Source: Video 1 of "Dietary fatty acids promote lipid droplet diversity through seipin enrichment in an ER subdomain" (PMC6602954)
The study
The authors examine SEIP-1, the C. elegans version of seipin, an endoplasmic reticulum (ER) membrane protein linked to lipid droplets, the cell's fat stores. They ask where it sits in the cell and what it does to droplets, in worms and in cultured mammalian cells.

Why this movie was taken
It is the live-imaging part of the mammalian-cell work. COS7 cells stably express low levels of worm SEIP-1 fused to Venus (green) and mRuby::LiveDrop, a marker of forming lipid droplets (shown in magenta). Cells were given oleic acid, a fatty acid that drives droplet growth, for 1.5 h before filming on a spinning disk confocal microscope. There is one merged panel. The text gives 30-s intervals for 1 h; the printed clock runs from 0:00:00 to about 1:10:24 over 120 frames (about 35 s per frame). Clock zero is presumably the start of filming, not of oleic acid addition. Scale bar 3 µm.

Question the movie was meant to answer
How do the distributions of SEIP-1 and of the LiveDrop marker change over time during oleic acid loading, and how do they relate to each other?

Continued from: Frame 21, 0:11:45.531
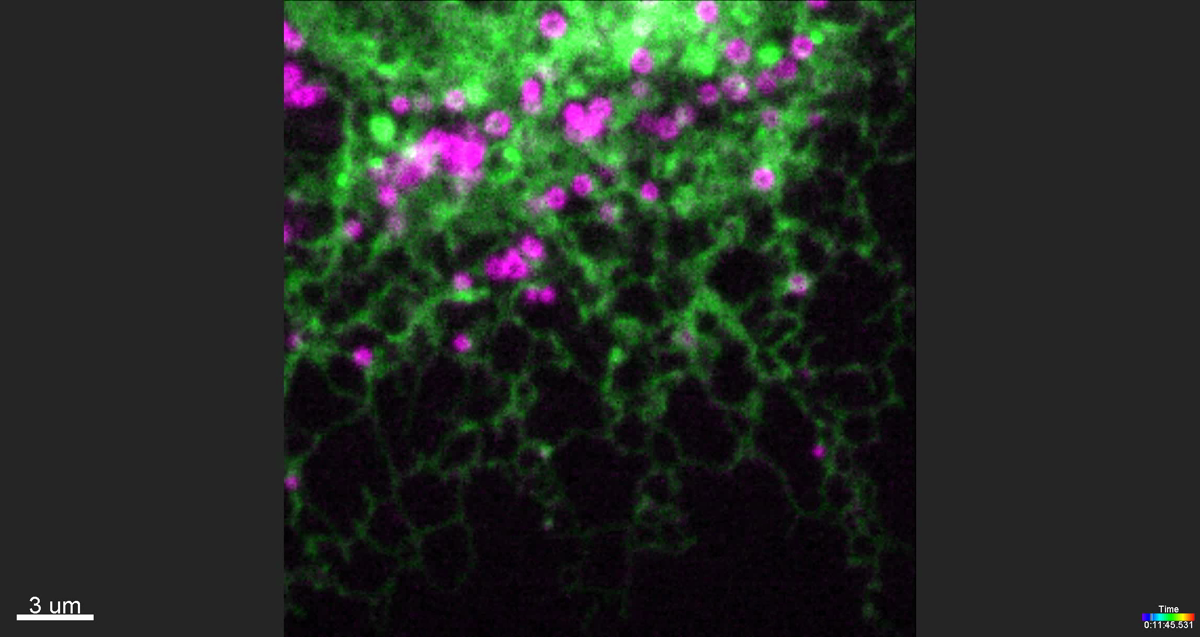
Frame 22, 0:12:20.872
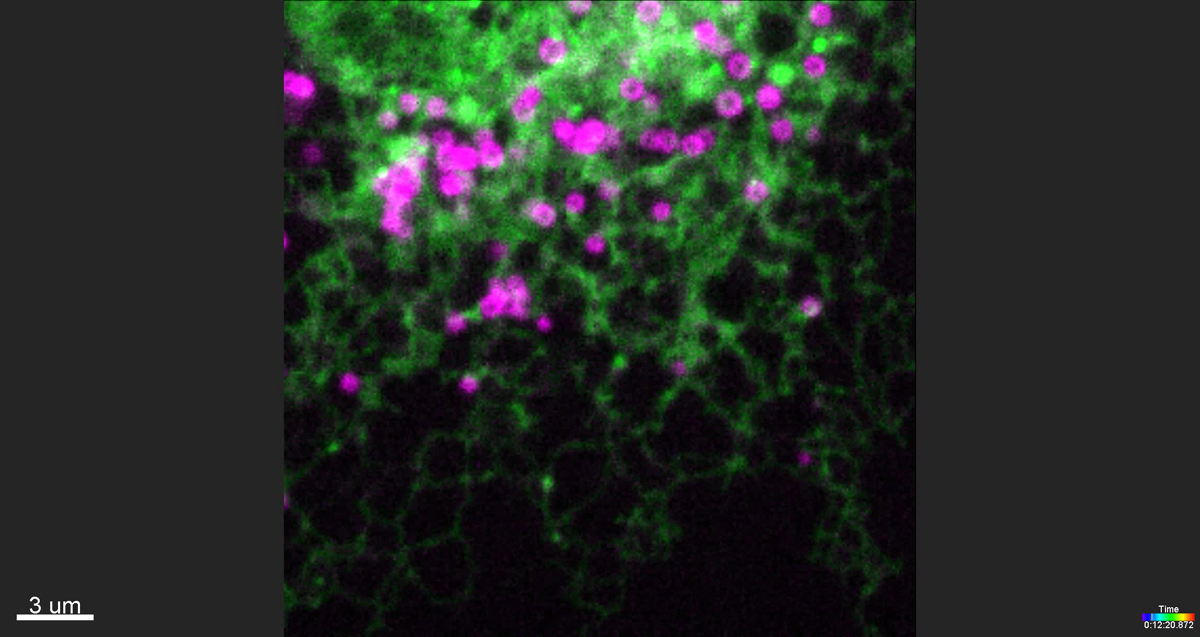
The large droplet mass at the dense ER border splits into two lobed clusters about 2 µm apart, so it too was held together by docking rather than fusion. Farther out, the second clump packs tightly again. Of the two small droplets that touched beside it, only one remains distinct and is no larger, so its partner more likely joined the clump or left focus than fused with it.

Peripheral droplets, nearby ER and the junction punctum have moved back outward by about 1–1.5 µm, reversing the previous inward run. Such shared, reversible motion fits cell or cytoplasmic movement better than sustained transport.

SEIP-1 still overlaps the two tracked droplets on the side of the network opposite the large clusters, extending those contacts. The rounded SEIP-1 body near the border mass is lost, and a bright irregular SEIP-1 patch now lies against one of the new clusters. The body may have been pressed there and reshaped, favouring deformable ER, but one interval cannot confirm its identity or show recruitment to those droplets.

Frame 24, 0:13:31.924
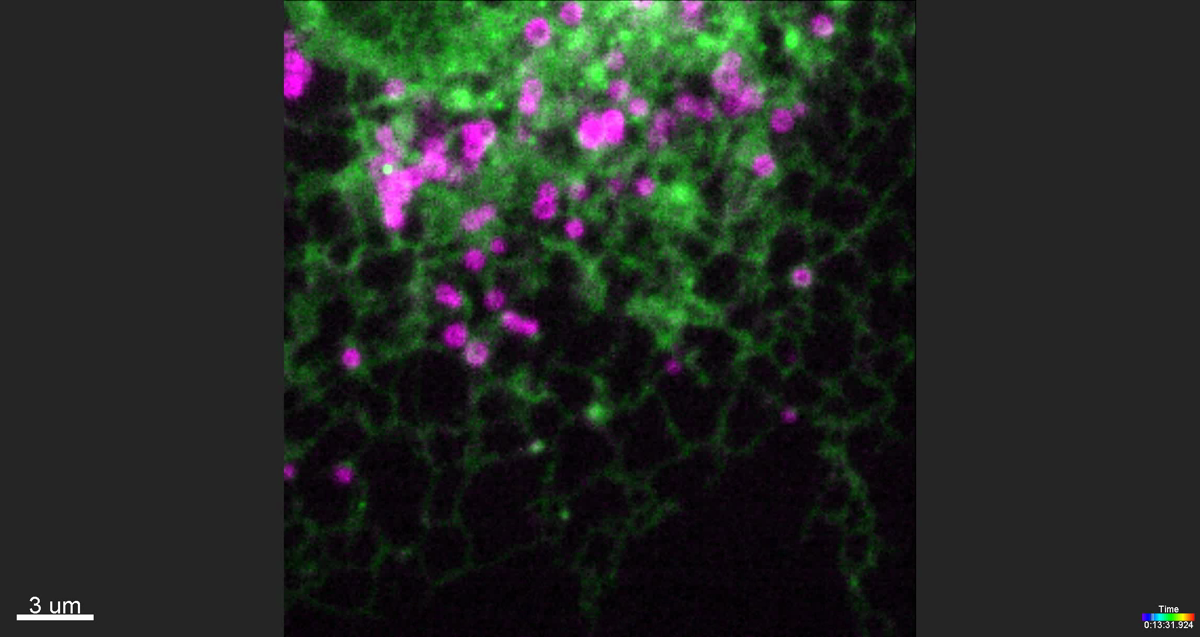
The second clump, outside the dense ER, comes apart within about a minute into separate droplets and one touching pair, so its tight packing was again reversible docking. Nearer the nucleus, another cluster contracts into one rounded mass and then reopens as two lobes about 1 µm wide. They are probably packed droplets, though fusion within a lobe cannot be excluded. At the outer left, a droplet probably enters from outside the field; it gives no evidence of new formation.

Several peripheral droplets and the junction punctum move inward again by about 1–2 µm, while at least one droplet hardly shifts, so cytoplasmic flow or ER tethering probably varies locally.

SEIP-1 remains around the tracked outer droplet, now a LiveDrop rim with a dim centre, supporting lasting contact. Its partner nearer the dense ER keeps only weak overlap. The irregular SEIP-1 patch gives way to a sharp punctum lodged in the border cluster in successive frames, making a compact ER domain, seipin focus or aggregate more plausible than the reshaped ER body I suggested earlier.

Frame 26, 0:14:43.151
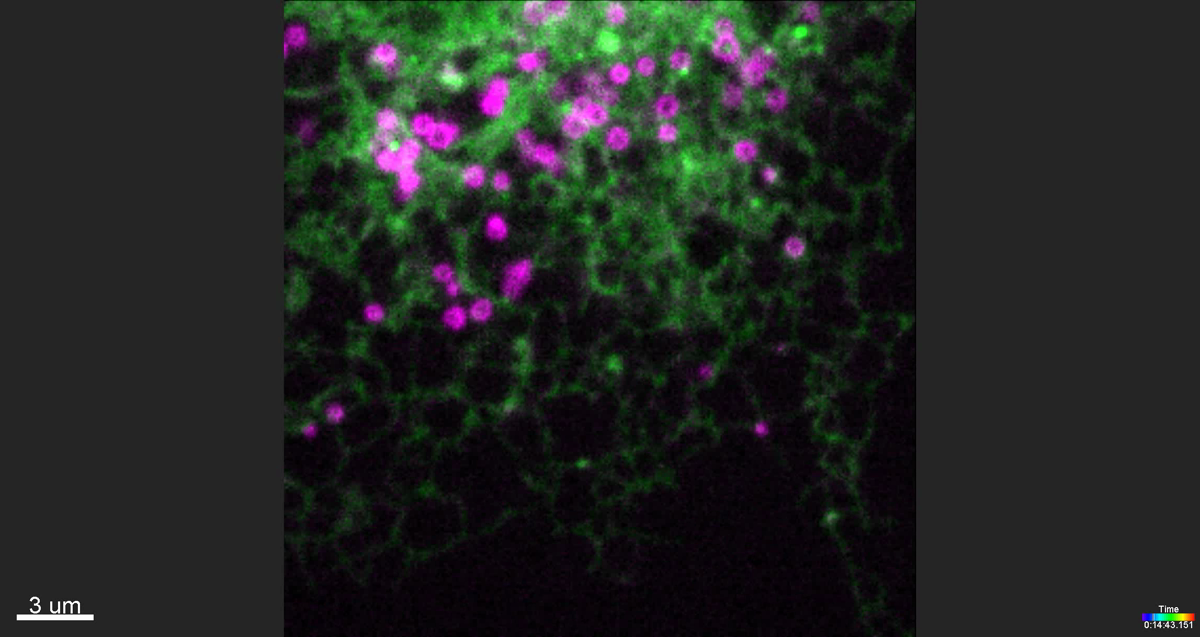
The droplet clusters are loosening again, which shows that the two large lobes nearer the nucleus were packed droplets rather than fused ones. Within a minute they become irregular and then resolve into several bodies under 1 µm across, many with a LiveDrop rim and a dim centre, as expected of oil cores bounded by a labelled monolayer.

Peripheral droplets, ER junctions and SEIP-1 puncta drift about 1–2 µm further inward, and part of the outer network pulls back. One marginal ER strand stays extended, so the retraction is probably local.

SEIP-1 remains around the tracked outer droplet after a 1 µm move, extending that contact. Beside its partner nearer the dense ER, a small droplet carrying both signals appears and then separates; it could be newly formed, but may simply have come into focus. The SEIP-1 punctum stays lodged among the border droplets as the cluster rearranges, suggesting that it is physically held there. Another droplet loses its overlap, consistent with passing ER, and most SEIP-1 stays ER-wide.

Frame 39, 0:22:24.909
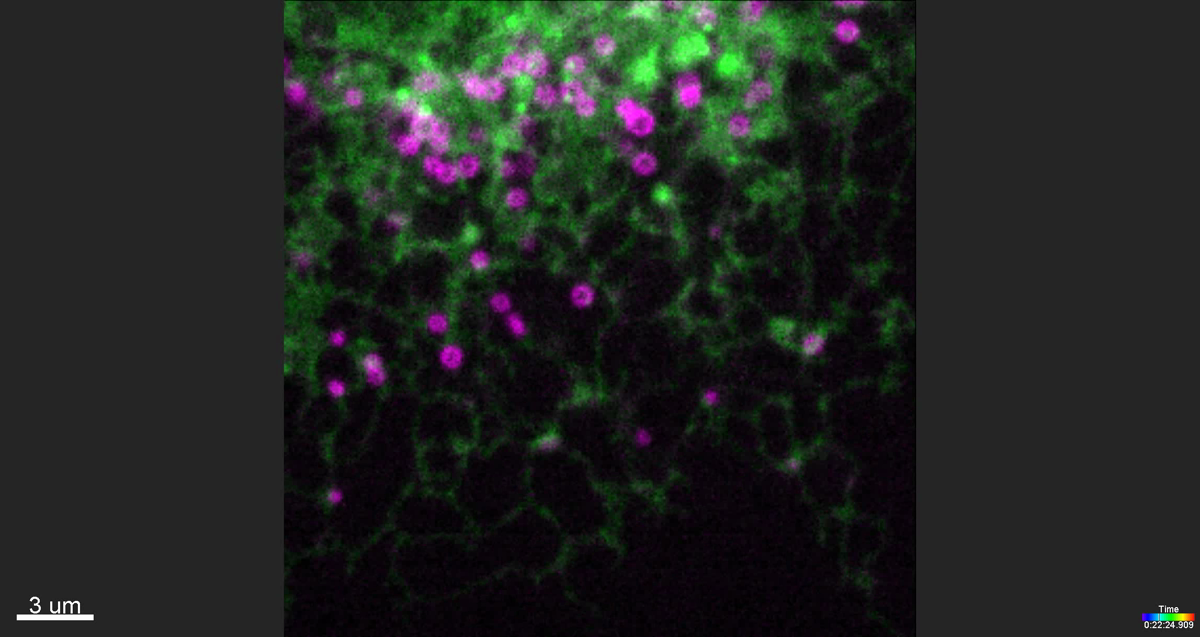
SEIP-1 still stays on a small set of droplets, but its amount there fluctuates, while the stored fat shows little clear growth. The tracked outer droplet travels nearly 4 µm outward. Between about 0:16:30 and 0:18:30 it is nearly free of SEIP-1 above the surrounding ER, then regains it from about 0:19, with a SEIP-1-rich ER patch beside it in the later minutes. The contact is therefore renewable rather than constant, although a tilt of the contact out of focus could also dim it. Another small droplet across the network also carries SEIP-1 in several frames, adding a likely stable contact. A few outer ER foci carry LiveDrop as well, possibly nascent droplets, but none enlarges clearly.

Compact SEIP-1 bodies about 1 µm or more across, mostly without a LiveDrop rim, cluster in the dense ER by the end. Several such bodies were already evident around 0:10, so this is partly regrouping, and the dimming ER around them makes them stand out more. At least one persists through the later minutes. They are probably folded ER or protein-rich domains rather than SEIP-1-coated droplets.

Droplets form an arc and a shorter row beside the dense ER that both break up, again showing docking. More of the separated droplets now appear as LiveDrop rims with dim centres, which may reflect better focus rather than growth.

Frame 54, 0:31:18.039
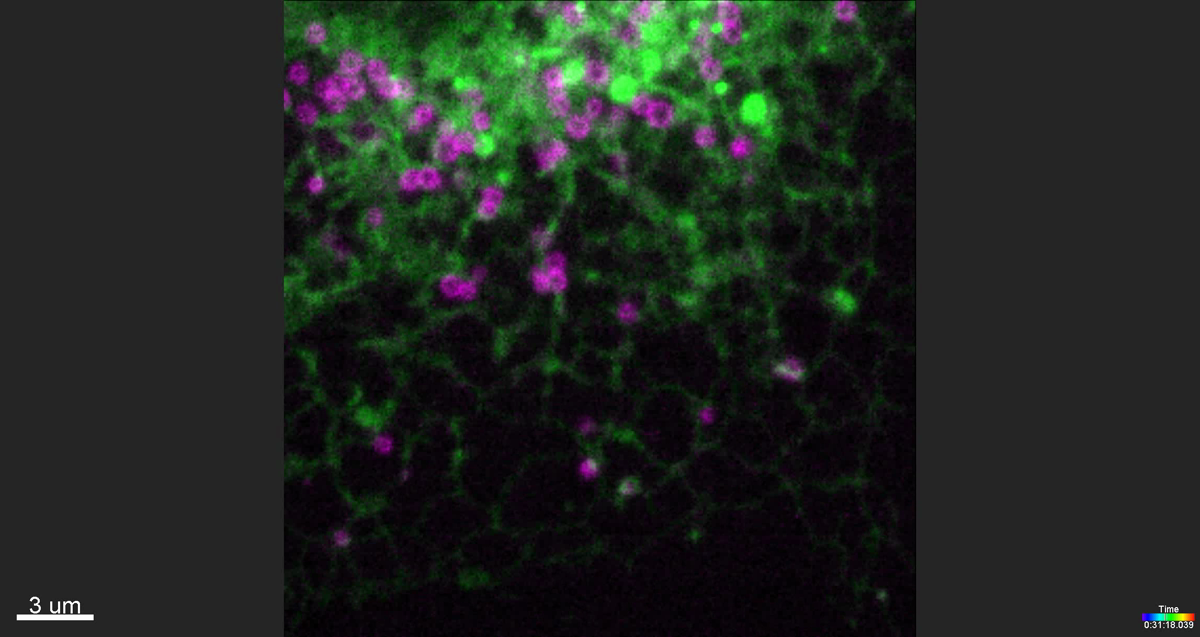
Some SEIP-1 is now held in discrete, stable ER bodies, while the droplets show little net growth. Two of these bodies in the dense ER persist throughout and become rounder and sharper, about 1 µm across, without a LiveDrop rim. They could be stacked or whorled membrane, sometimes promoted by weakly self-associating fluorescent tags, or ER protein inside lysosomes; this movie cannot distinguish these. A smaller body, if correctly followed, changes droplet neighbours, arguing against a fixed seipin contact.

Farther out, SEIP-1 stays with the tracked droplet even after the SEIP-1-rich patch beside it moves about 3 µm away, so the patch was not the source of the overlap. A second small structure carrying both signals lasts the whole interval without clear enlargement, supporting a long-lived SEIP-1-associated droplet, not necessarily a newly forming one.

An elongated group, probably the same droplets, ends as three touching lobes, again favouring docking over fusion. Thin ER tubules have also spread into the formerly empty margin.

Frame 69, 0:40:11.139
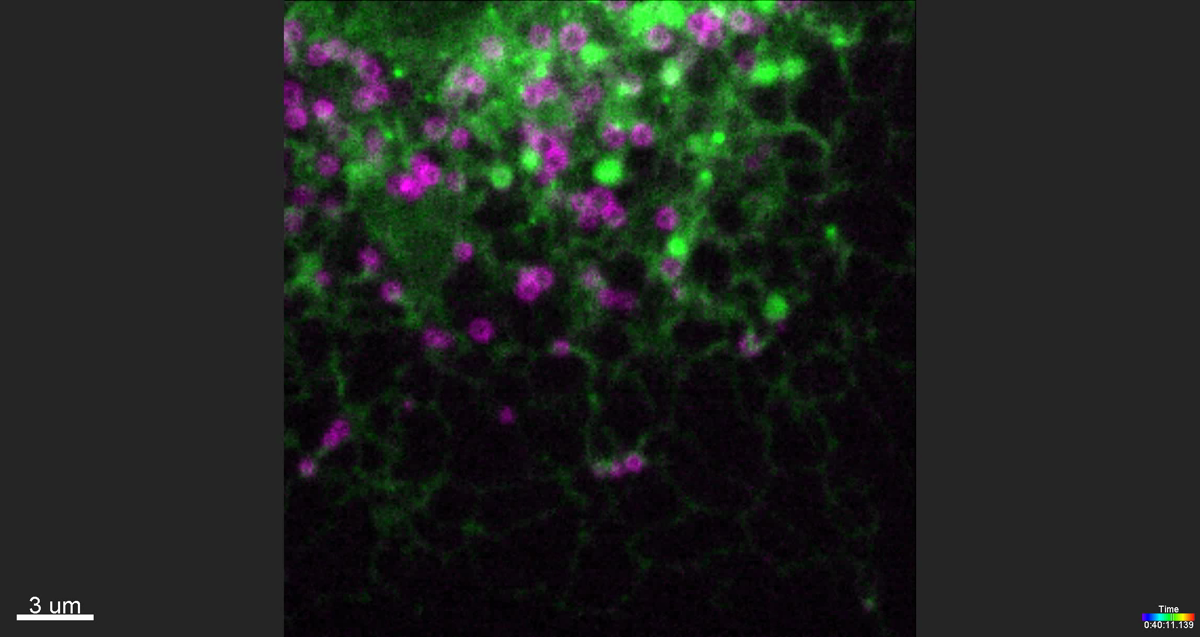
Compact SEIP-1 bodies now reach farther out among the droplets, while the stored fat still shows no clear net growth. Few are evident midway, but in the last three minutes several 0.5–1 µm bodies sit in the outer part of the dense ER. At least three seem to persist, so they are probably carried out with the advancing ER or come into focus, with new assembly possible. I earlier left lysosomes open; Venus normally dims in acid while mRuby resists it, so bright, LiveDrop-poor bodies fit folded or protein-rich ER better.

The tracked outer droplet keeps a LiveDrop rim with SEIP-1 along part of it throughout, strong evidence for lasting contact. Nearby, small droplets, some carrying SEIP-1, gather into a short row along an ER tubule. They are probably tethered there, but their long-lived overlap need not mean new formation. The three-lobed group strings out and repacks, again docking. The outermost network looks fainter, possibly through focus or bleaching.

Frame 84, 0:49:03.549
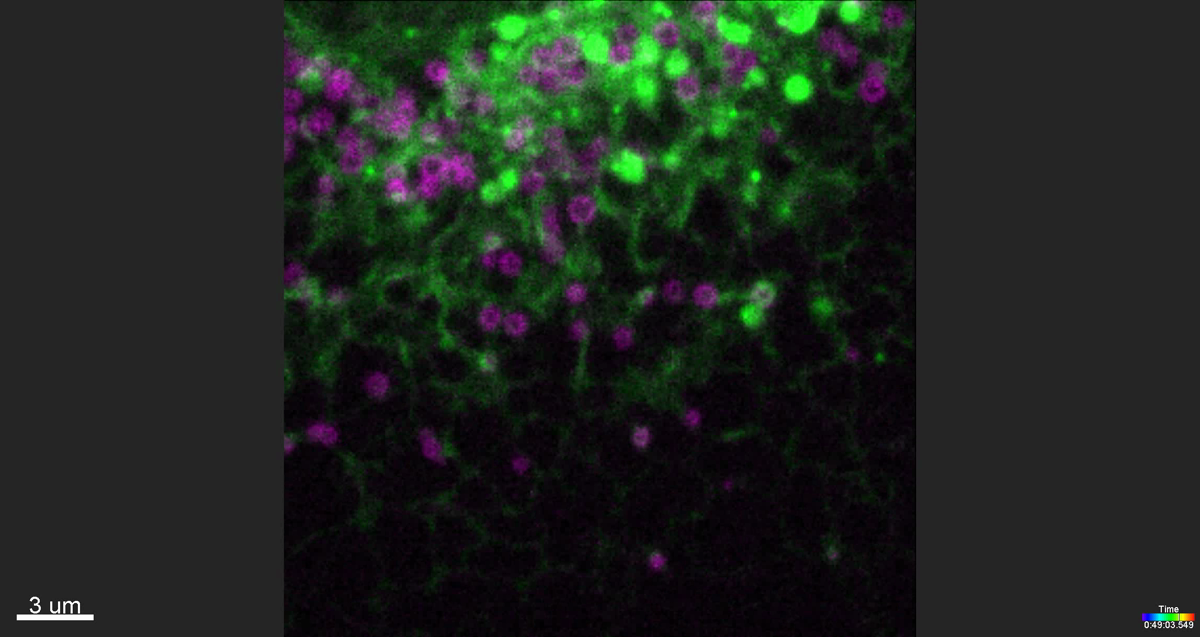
SEIP-1 is becoming more prominent around one long-lived droplet while most others remain nearly free of it. The tracked outer droplet begins with SEIP-1 along part of its rim and, through the later minutes, shows a paler, nearly complete ring carrying both signals. This suggests more ER wraps it or more SEIP-1 gathers at its contact zone; light microscopy cannot say whether SEIP-1 has entered the droplet monolayer. A compact SEIP-1 body separates from this droplet and later lies against it, so the body is not the ring itself, though it could be connected ER.

The short row of small droplets disperses within about a minute, so I overstated its tethering along that tubule. At least one member probably keeps its SEIP-1 while moving, so the overlap does not depend on the row.

Bright SEIP-1 bodies multiply in the dense ER, some persisting for minutes without LiveDrop rims, supporting continuing sequestration into folded or protein-rich ER. Droplets keep separating and regrouping without clear growth. The outer network is fainter; focus, bleaching or redistribution could contribute.

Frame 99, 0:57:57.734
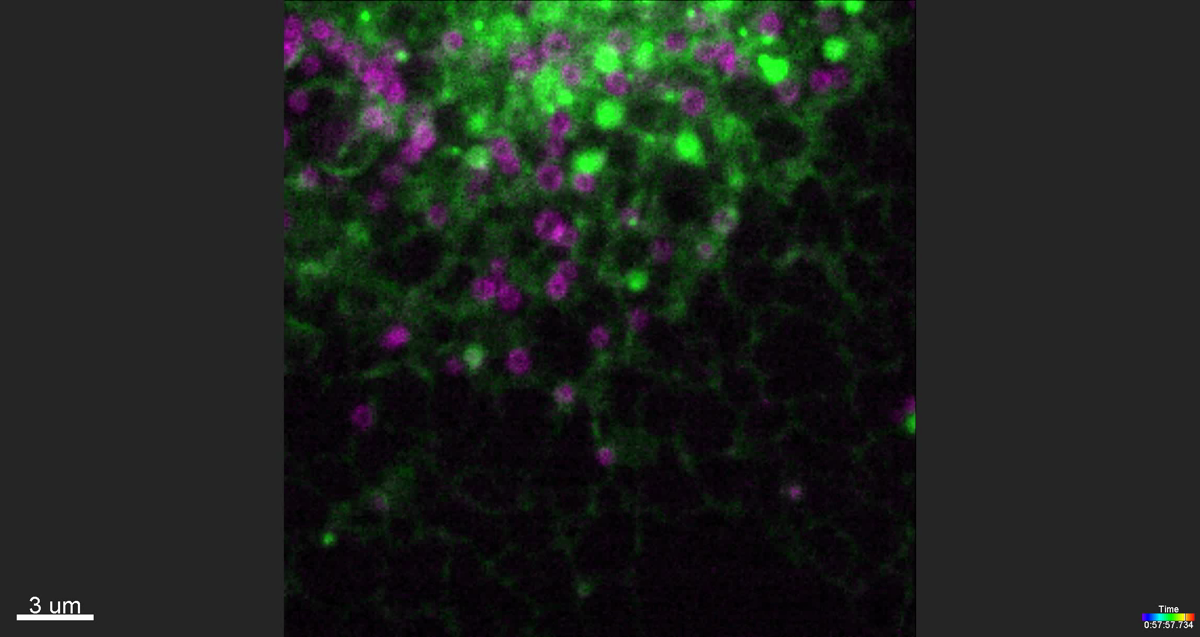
SEIP-1 is building up on one small peripheral droplet while it stays on a few others. The small structure that has carried both signals since the first half-hour gains SEIP-1 steadily and by about 0:57 shows a ring of it around a dim centre, even though SEIP-1 in the network is fading. Its LiveDrop profile has widened from about 0.5 µm to nearly 0.7 µm over that time, so this looks like a droplet slowly growing with seipin at its surface. Around 0:52 it sits on a SEIP-1-rich tubule that trails from it, direct evidence that the shell connects to ER.

The tracked outer droplet keeps SEIP-1 on a LiveDrop rim for most of the interval, ending as a paler, hazier ring, perhaps out of focus. A compact SEIP-1 body parts from it, returns beside it and is later lost from its flank while the ring remains, so the rim signal does not depend on that body. Most neighbours remain nearly free of SEIP-1.

In the dense ER, three SEIP-1 bodies gather in a touching arc and then separate, behaving as discrete packets of probably folded or protein-rich ER. Droplets likewise stack into a column 3–4 µm long that breaks up, without clear fusion. The thin outer network persists in several regions, arguing against its wholesale loss.

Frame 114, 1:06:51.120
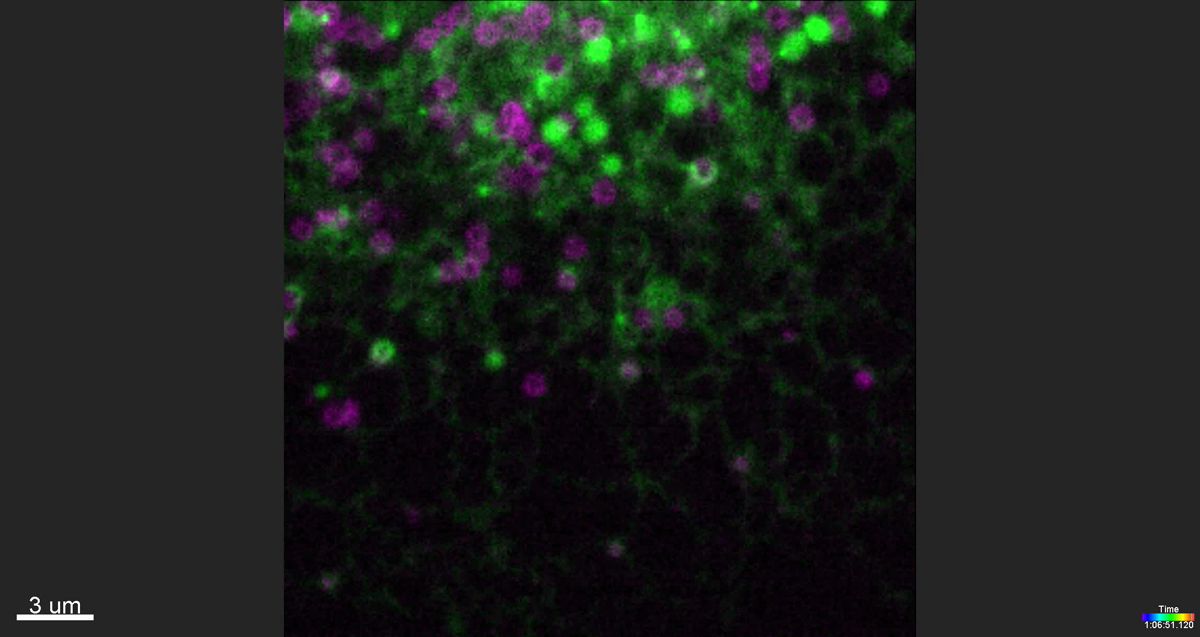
SEIP-1 now encloses two particular droplets that have carried it for a long time, rather than coating a fresh one. The tracked outer droplet has drifted inward and lies at the edge of the dense ER. Its ring, hazy at first, is sharp and nearly complete by about 1:01, roughly 1 µm across, and persists as the droplet moves. Since it was already ringed in the previous intervals, much of this change is probably focus, with some further gain of SEIP-1. A smaller droplet beside it stays LiveDrop-rich with less SEIP-1, so ER density alone is an unlikely explanation. SEIP-1 extends slightly beyond the LiveDrop signal, which fits an ER domain wrapping the droplet better than spread across its monolayer, though the separation is near the resolution limit. In worm tissues, SEIP-1 forms such ER cages around a subset of droplets (PMC9015696).

The small droplet farther out keeps gaining SEIP-1 and widens to about 0.75 µm in LiveDrop and 0.9 µm in SEIP-1, now as a bright shell with a dim centre. Growth and SEIP-1 gain go together here, though the movie cannot say which drives the other. A third peripheral droplet carries a thinner SEIP-1 rim, and a partial ring appears on a droplet in the dense ER at the far side. Most other droplets still lack SEIP-1 and show no clear growth, so enrichment is selective.

Near the dense ER, a row of droplets forms and disperses, while solid SEIP-1 bodies regroup separately, without LiveDrop rims.

